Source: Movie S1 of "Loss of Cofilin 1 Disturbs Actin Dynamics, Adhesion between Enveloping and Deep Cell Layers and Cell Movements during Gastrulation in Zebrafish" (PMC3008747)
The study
The authors use antisense morpholinos (MO) against cofilin 1, an actin-binding protein, in zebrafish embryos and examine cell layers and cell movements during gastrulation.

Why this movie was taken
It is the control recording, from an embryo injected with a standard MO (StdMO) that matches no known zebrafish sequence. Membrane-bound GFP (GFP-GAP43 mRNA, green) outlines the cells. Live confocal imaging, single panel, from the 7.5 to 8.5 h post-fertilization period. The recording lasts 10 min; the movie caption says 15 s between frames, but the methods and figure legend say 10 s, which fits the roughly 61 distinct frames. The caption says dorsolateral cells; the methods say ventral leading edge. In the matching figure, the single-cell-thick enveloping layer (EVL) is to the right, yolk to the left, animal pole up and vegetal pole down; deep cells (DEL) lie beneath the EVL. No clock, scale bar or label is visible in the frames supplied; identification rests on file order and caption.

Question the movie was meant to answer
In a control embryo, how do the deep cells and the EVL behave relative to each other, and what do the deep cells' shapes do over time?

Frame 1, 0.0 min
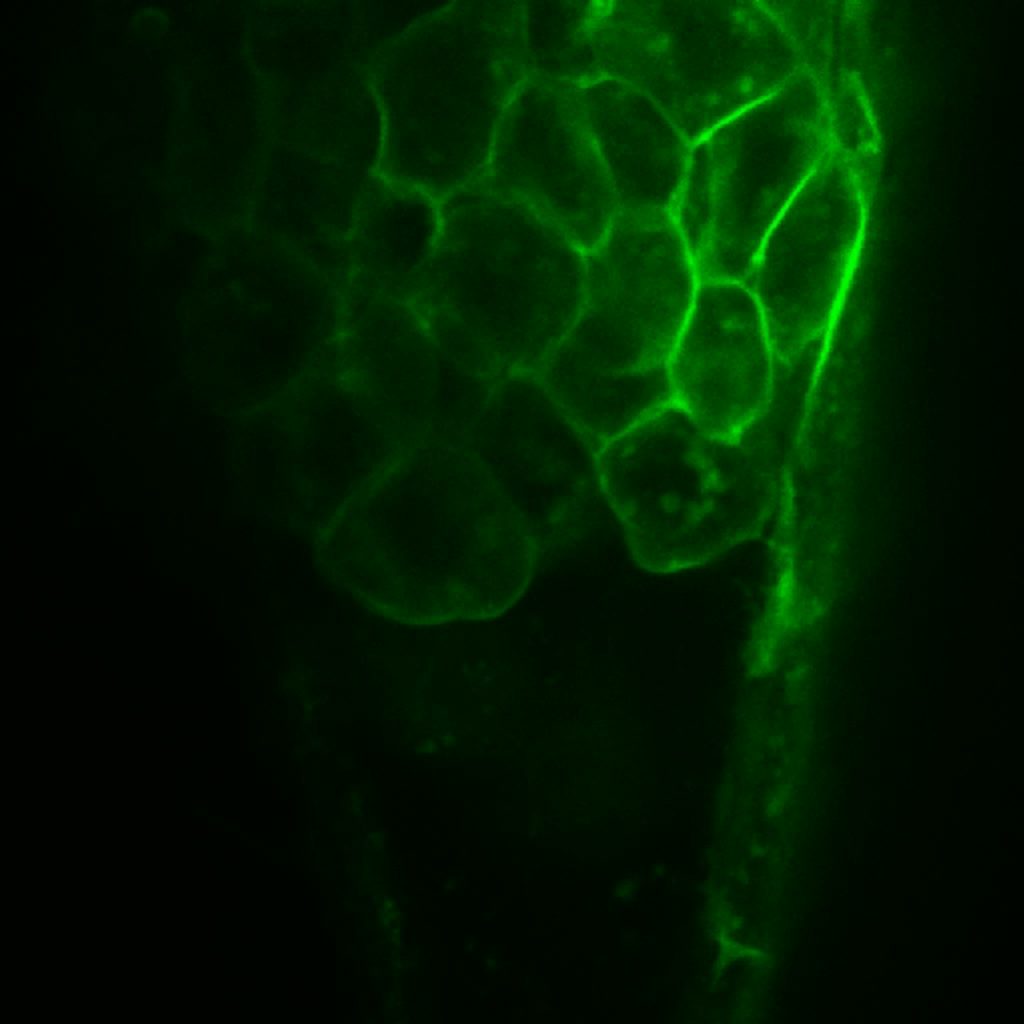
The embryo is in mid-gastrulation, when its cell layers spread from the animal pole over the yolk toward the vegetal pole (epiboly). The EVL is a thin, tightly joined epithelium whose margin is coupled to the yolk syncytial layer, which helps draw it vegetally. Beneath it, deep cells are motile and bound more flexibly, largely through E-cadherin, so they can rearrange while the tissue coheres. Both depend on cortical actin, which cofilin 1 severs and disassembles so that filaments can turn over. The control MO should leave cofilin intact, so this recording sets the baseline for how deep cells change shape and keep contact with the EVL.

Membrane GFP-GAP43 shows deep cells packed as polygons, with continuous shared borders and few obvious gaps; borders probably look brighter where two membranes abut. Cells nearest the EVL are elongated or wedge-shaped and lie close against its thin, stretched sheet. At the vegetal front, two deep cells have smooth, rounded free edges, as expected where membrane lacks neighbours, and one contains labelled internal bodies, probably endosomes or other vesicles. EVL-side membrane continues vegetally beyond these cells, suggesting that the surface layer leads. The tissue therefore starts cohesive, with no obvious blebs; one frame cannot reveal movement.

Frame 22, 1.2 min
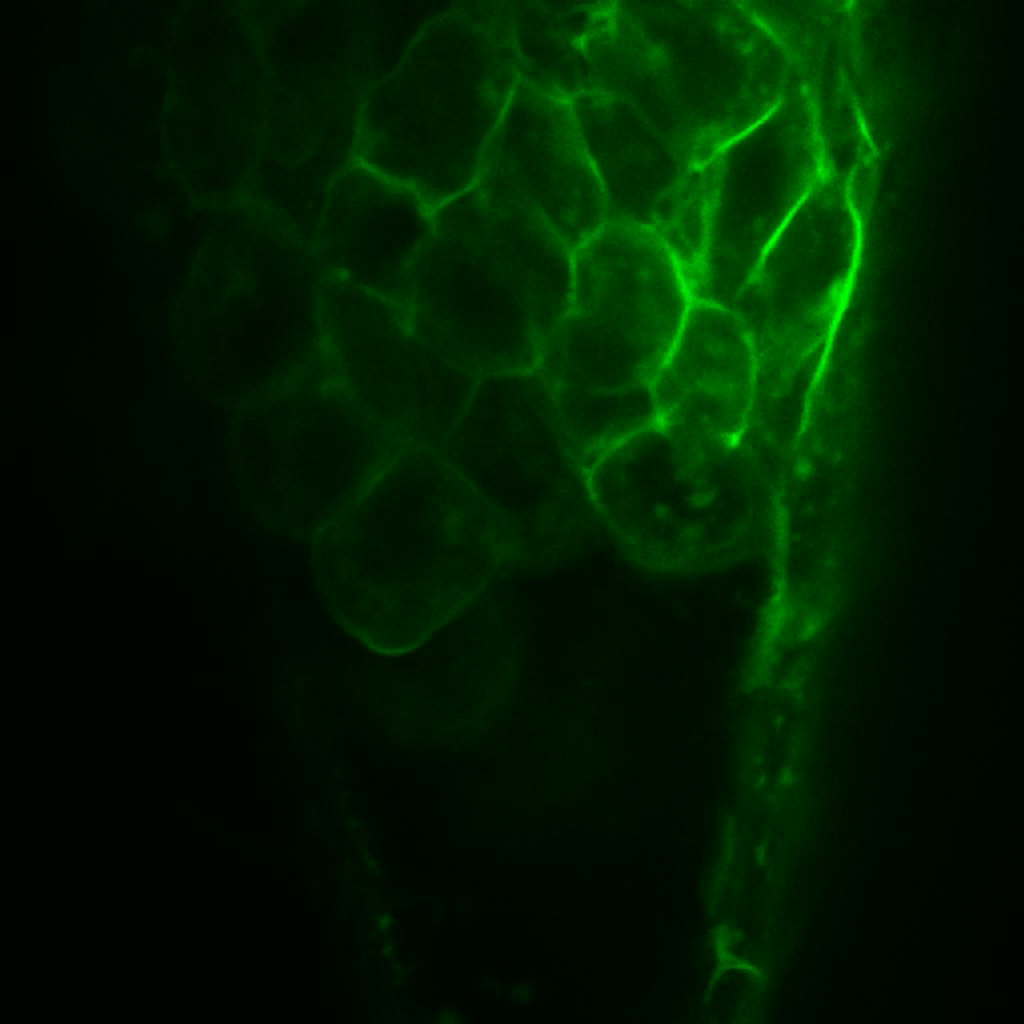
The deep cells are reshaping while keeping most of their contacts, with no whole-cell change of neighbours visible. At the vegetal front, the deep cell farther from the EVL keeps its broad base for about the first half-minute. It then narrows and pushes a blunt, smooth tip vegetally, probably through cortical actomyosin remodelling that redistributes its contents.

The vesicle-filled leading cell starts with its vegetal corner against the EVL, then rounds up. By 0.7–1.0 min a narrow dark slit separates it from the EVL, so this contact is easily lost, probably because cortical tension outcompetes weak adhesion. By 1.2 min its outline blurs as it partly leaves the focal plane, so its dimming need not mean lost membrane.

Farther back, a straight border between deep cells becomes several small membrane loops by 1.0 min, while the cell just vegetal domes up beside it. This may be local contact loosening with small protrusions or folds, though an oblique view of the border could look similar.

The EVL stays thin and continuous. It and the adjacent deep-cell junctions shift only slightly vegetally, so differential movement between the layers is not yet clear.

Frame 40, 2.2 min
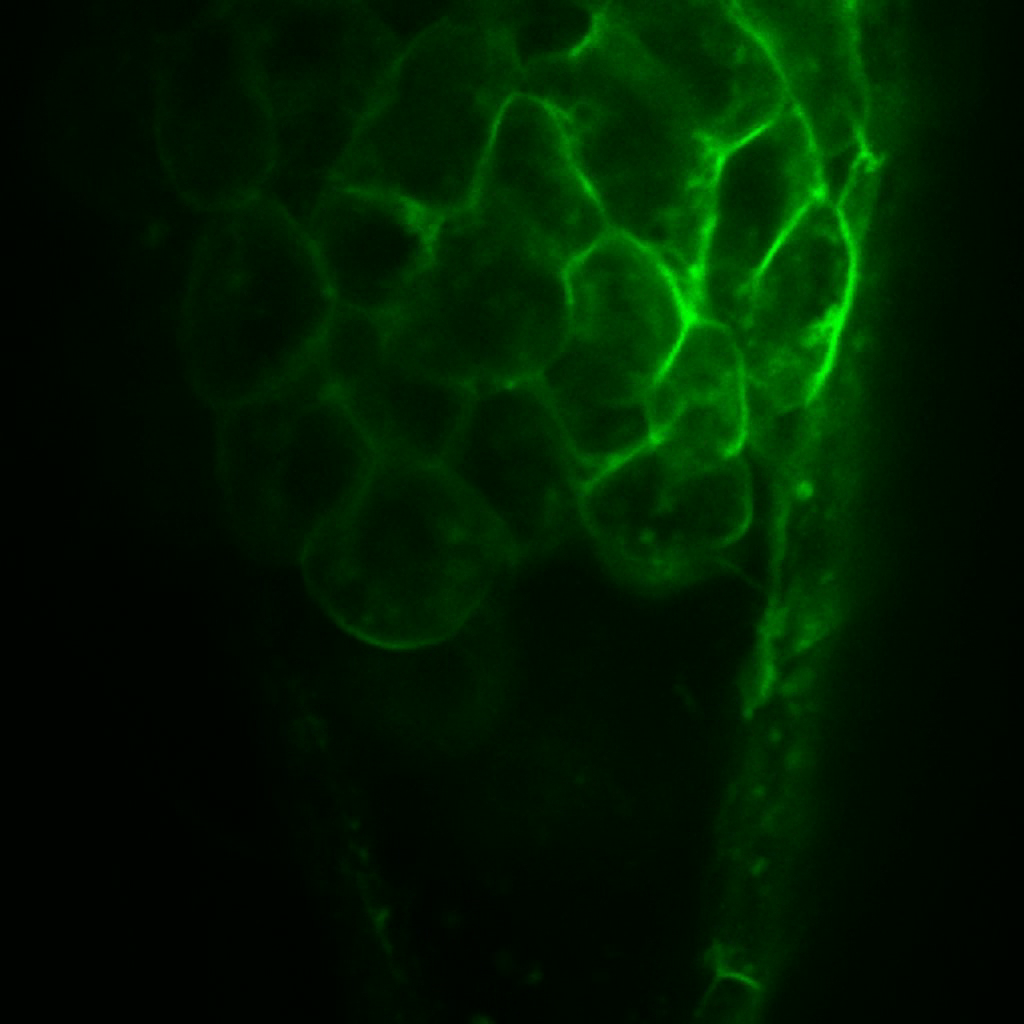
The deep cells are making and breaking contact with the EVL within tens of seconds, while the tissue as a whole stays cohesive. The vesicle-filled leading cell's outline sharpens again, supporting a focal shift as the cause of its earlier dimming. By 1.5 min it lies flat against the EVL. From about 1.7 min a gap opens on the animal side of this contact and spreads vegetally, and by 2.2 min the cell has rounded away, leaving a fine strand toward the EVL. That strand is probably a membrane tether at a remaining adhesion, as expected if cortical tension outcompetes weak adhesion.

The other leading cell loses its blunt tip and becomes broadly rounded, so that extension was reversible. Farther back, most of the membrane loops give way to one continuous border, suggesting that the contact re-formed, although a changed focal plane could contribute. Nearby deep-cell and EVL junctions shift vegetally by similar small amounts, so one lost contact has not separated the layers' movement.

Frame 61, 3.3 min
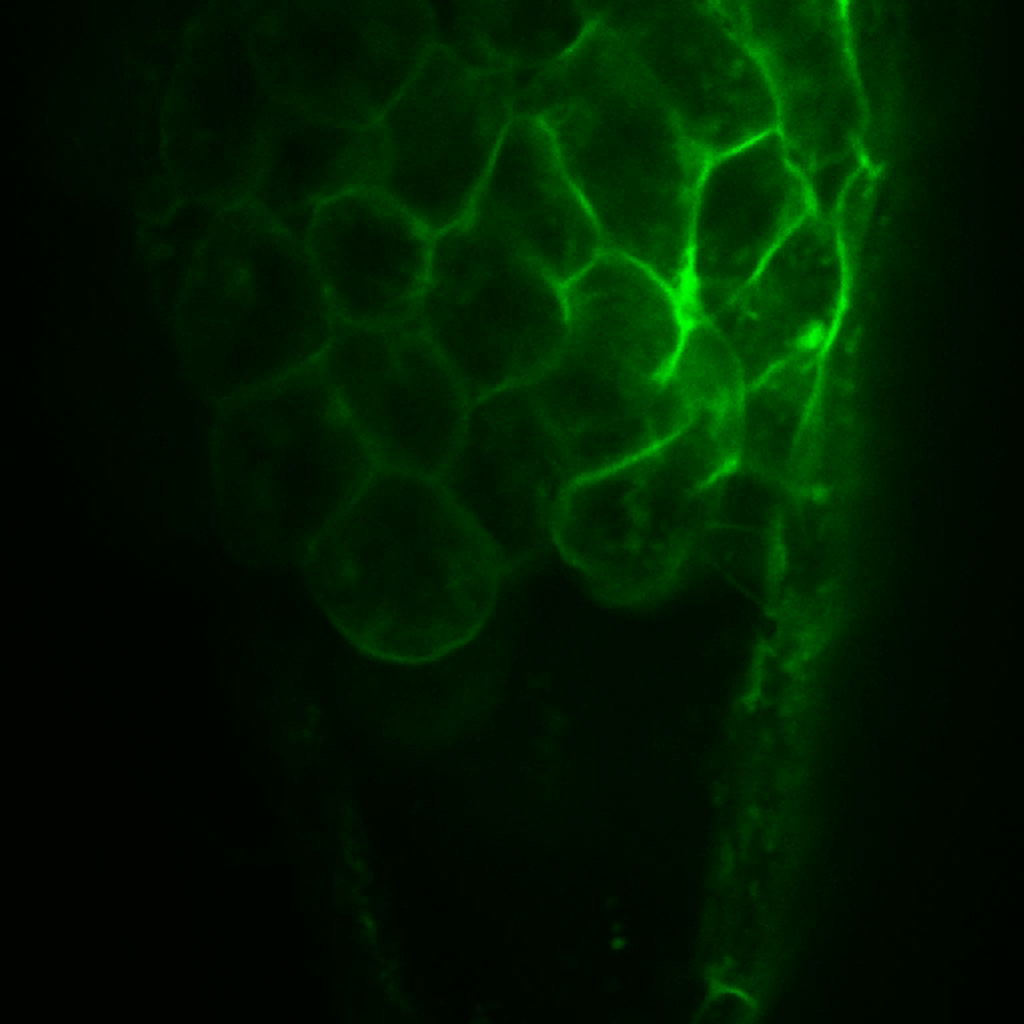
The vesicle-filled leading cell keeps withdrawing from the EVL but is not fully released. As it rounds and shifts yolkward, the gap widens, and from 2.5 min two fine strands span it. This supports the earlier tether reading: small adhesions probably hold while the cortex pulls the cell body away, though the strands could also be filopodia from either layer.

Just behind it, the small deep cell is losing its place in this plane. The domed border between it and the leading cell flattens into a straighter interface, and its own outline softens into diffuse membrane. Between it and the EVL, two new borders sharpen from about 2.8 min. One runs from the small cell to the bright membrane patch at the EVL, and the other reaches the EVL farther vegetally. By 3.3 min they outline a wedge-shaped deep cell against the EVL. One cell may be moving deeper while another comes up beside it, as in radial intercalation, which earlier in epiboly runs both toward and away from the surface (PMC3744077). A change of focal plane could look the same.

Farther from the EVL, outlines become more continuous and the other leading cell stays smoothly rounded. EVL junctions and the leading fronts advance vegetally by similar small amounts, so the layers still show no clear slippage.

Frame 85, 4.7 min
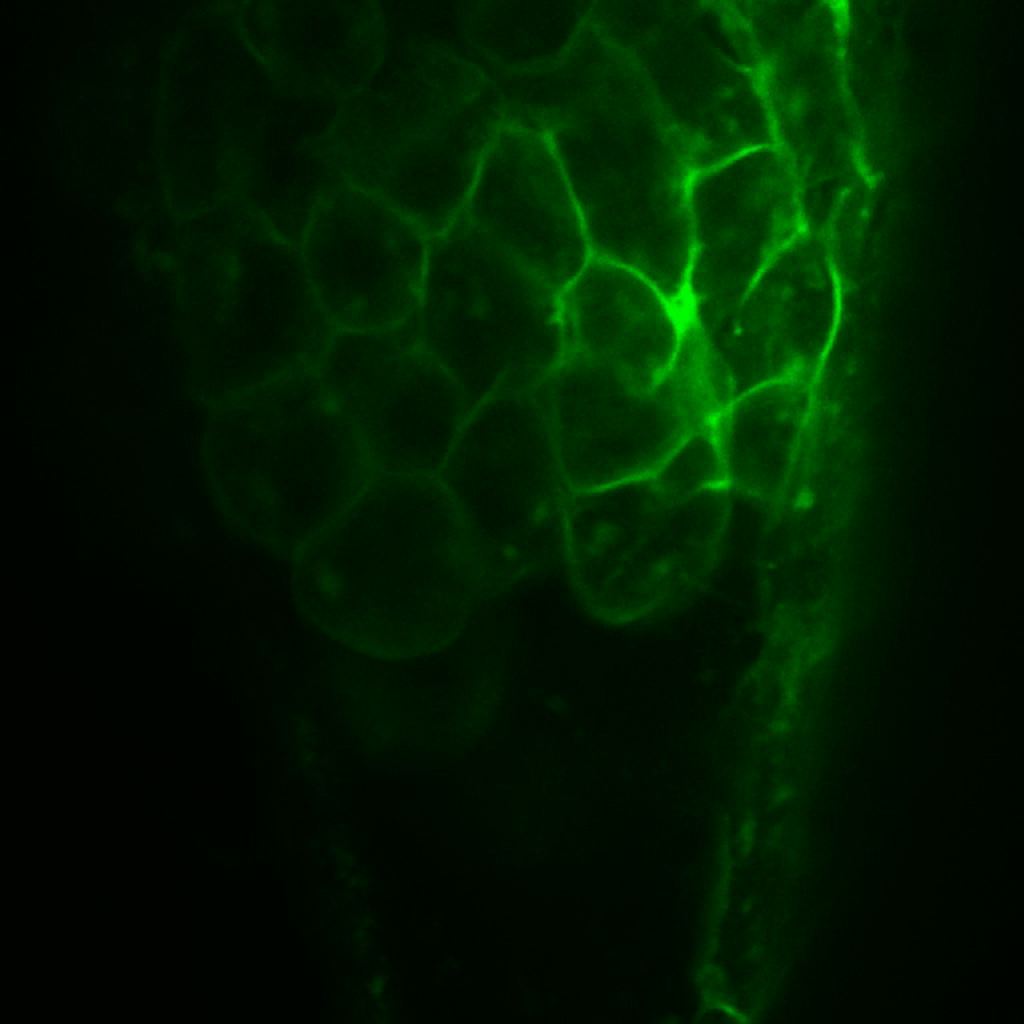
The vesicle-filled leading cell reverses its withdrawal and swings back toward the EVL, so its detachment was not a one-way release. From about 4.0 min its rounded EVL-facing side straightens and the gap narrows without closing. The strand nearer the animal pole is lost after about 4.2 min, but the vegetal one still spans the gap at 4.7 min, its EVL end moving vegetally with the EVL. It may have guided this return, but cortical relaxation or pushing by neighbours could also explain it.

Just behind it, the small deep cell's section closes to a diffuse fan of membrane. Its neighbours now meet there: the leading cell's animal-side border and the wedge cell's border to the EVL form almost one line by 4.4 min. The small cell has probably been squeezed to another depth, so neighbours have changed in this plane. From 4.5 min a small triangular compartment lies beside the junction. Its interior is about as bright as nearby cytoplasm and brighter than the open gap, so it is more likely a cell tip than interstitial space.

The other leading cell broadens without clear vegetal advance. Since the start, the vesicle-filled cell's front and an EVL junction far ahead have each advanced about a third of that cell's width, so shape changes still exceed any slippage between layers.

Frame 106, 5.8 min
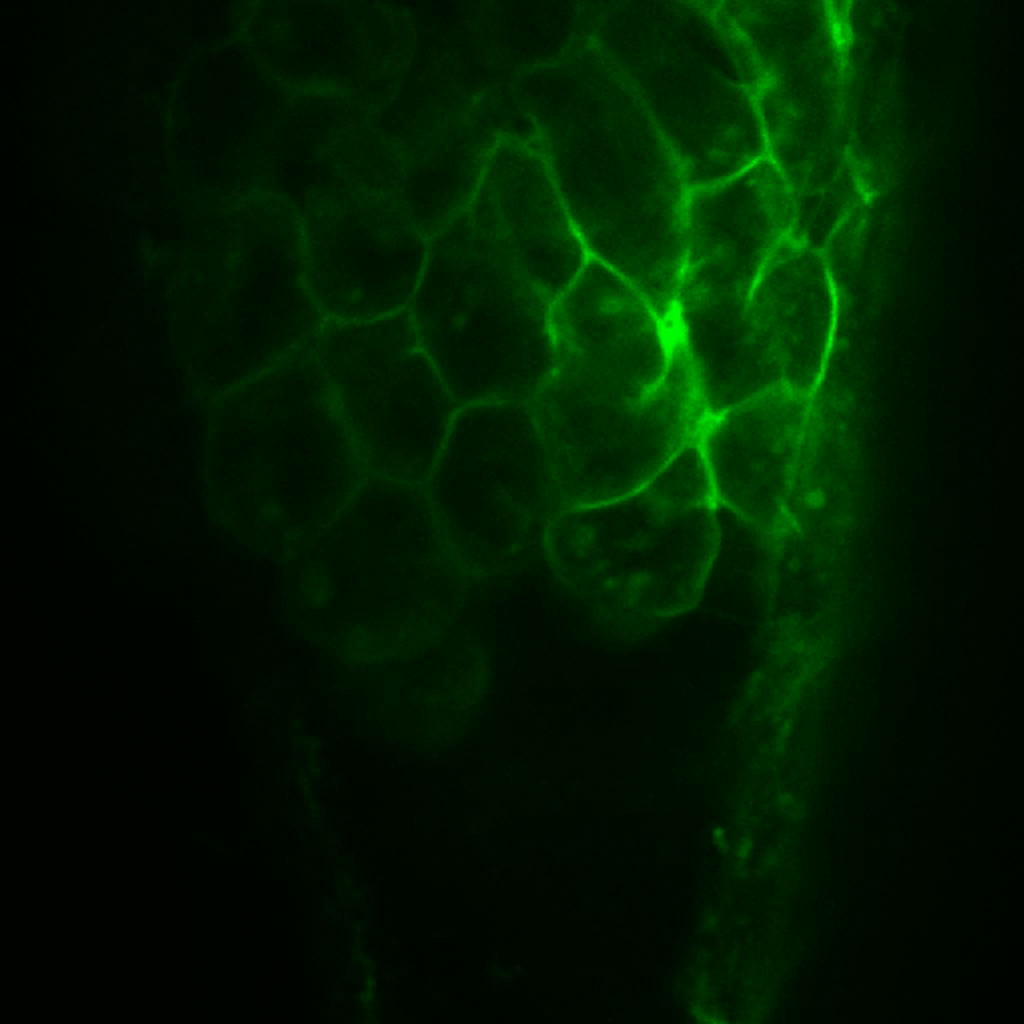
The vesicle-filled leading cell changes shape instead of completing its return to the EVL. Its outline fades from 4.9 to 5.4 min, probably with a shift in depth, then reappears angular by 5.7 min, with a straighter EVL-facing side and a blunt vegetal corner. The long-lived strand toward the EVL persists even while the outline is blurred and is rooted at this corner by 5.8 min. It has now lasted almost 4 min, so it may be a loaded tether pulling the corner out, although a different optical section through the cell could also look angular.

Behind it, the triangular compartment persists. Its base becomes faint while its EVL-side border lengthens in line with the leading cell's edge, so that leading cell, triangle and wedge cell stay joined along one taut-looking line. The convex border behind the triangle straightens, consistent with rising junctional tension.

Farther from the EVL, rounded outlines give way to straighter borders meeting at three-cell junctions, suggesting tighter packing, while the other leading cell blurs out of focus. EVL and deep-cell junctions again shift vegetally only slightly, without clear slippage.

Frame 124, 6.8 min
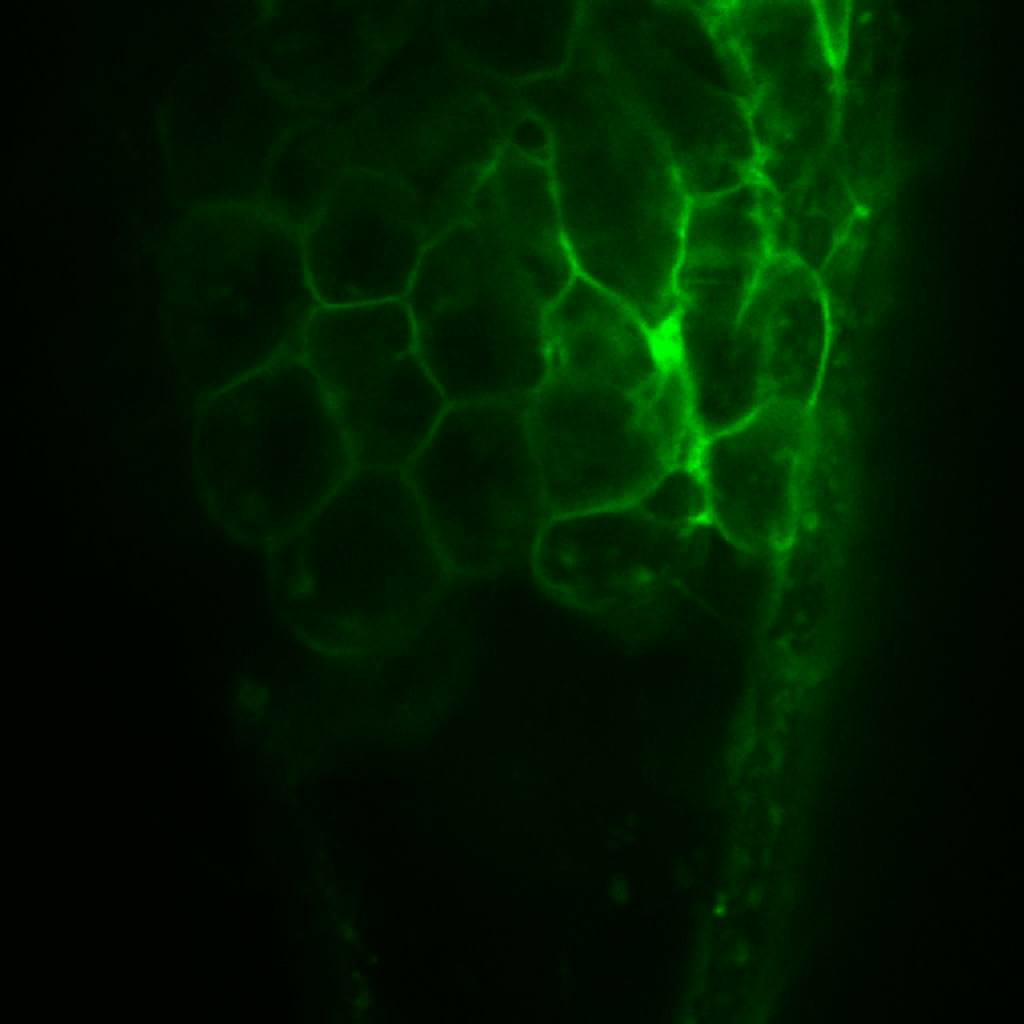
The vesicle-filled leading cell flattens toward the yolk side and draws away from the EVL, while the triangular compartment behind it becomes more sharply enclosed. From about 6.3 min the compartment's faint base brightens, and by 6.8 min a complete ring of membrane surrounds it, between the leading cell and the two deep cells behind. Its interior stays about as bright as neighbouring cytoplasm, so it is probably a cell tip or protrusion in section rather than a gap, though light scattered from its bright borders limits that reading. The leading cell's EVL-facing edge fades, while the long strand still points toward the EVL but no longer visibly reaches it, perhaps because its far end has left the plane.

The deep cell against the EVL rounds its straight vegetal edge into a smooth dome but stays pressed to the EVL, so contact persists as its shape changes. Behind it, the hooked process at the bright membrane patch spreads into a diffuse fan, perhaps a ruffle. Deeper in the tissue, a second small ring sharpens where several cells meet. It could be a protrusion or a small space; its interior brightness does not decide.

EVL junctions and neighbouring deep cells move vegetally together, whereas junctions nearer the yolk barely advance. Any relative movement therefore lies within the deep layer, though depth shifts may contribute.

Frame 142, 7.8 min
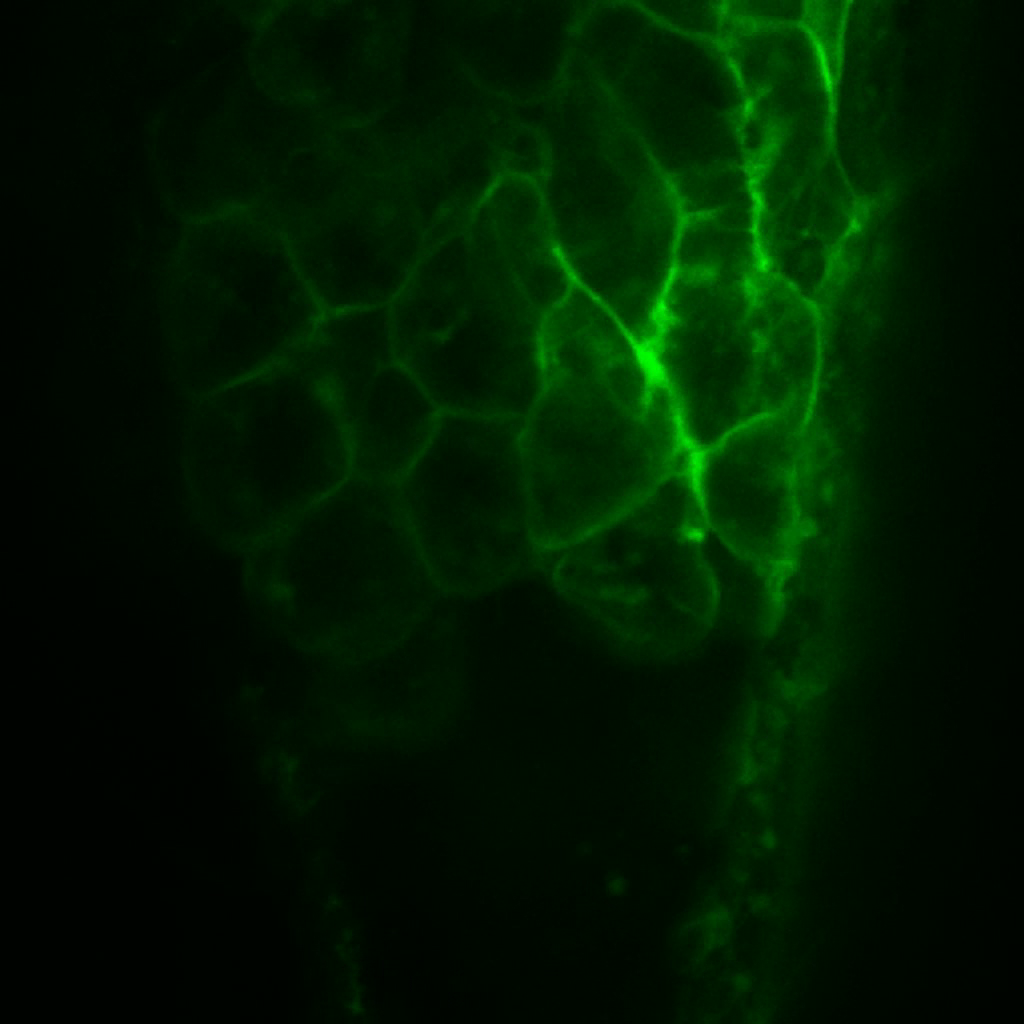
The vesicle-filled leading cell pushes back vegetally and toward the EVL. From 7.5 min it forms a smooth, rounded EVL-facing lobe, largely hiding the long strand. Local cortical relaxation may let its contents flow into this lobe, though a depth shift could contribute. The triangular compartment behind it loses its distinct base from about 7.3 min and narrows to a faint wedge. The bright knob of membrane at the compartment's vegetal corner, present there since about 4 min, stays bright, so the contact at this corner outlasts the shape changes around it. The deep cell behind extends its yolk-side corner vegetally and may be pushing the leading cell.

The deep cell against the EVL tapers from a dome into a vegetal wedge, keeping its EVL contact. The bright patch behind it narrows and its diffuse fan condenses into a short process, consistent with a retracting ruffle.

Farther yolkward, one deep cell shrinks in section and its animal-side border shortens, probably through squeezing or a depth change; no neighbour exchange is complete. EVL and adjacent deep-cell junctions still advance together by similar small amounts.

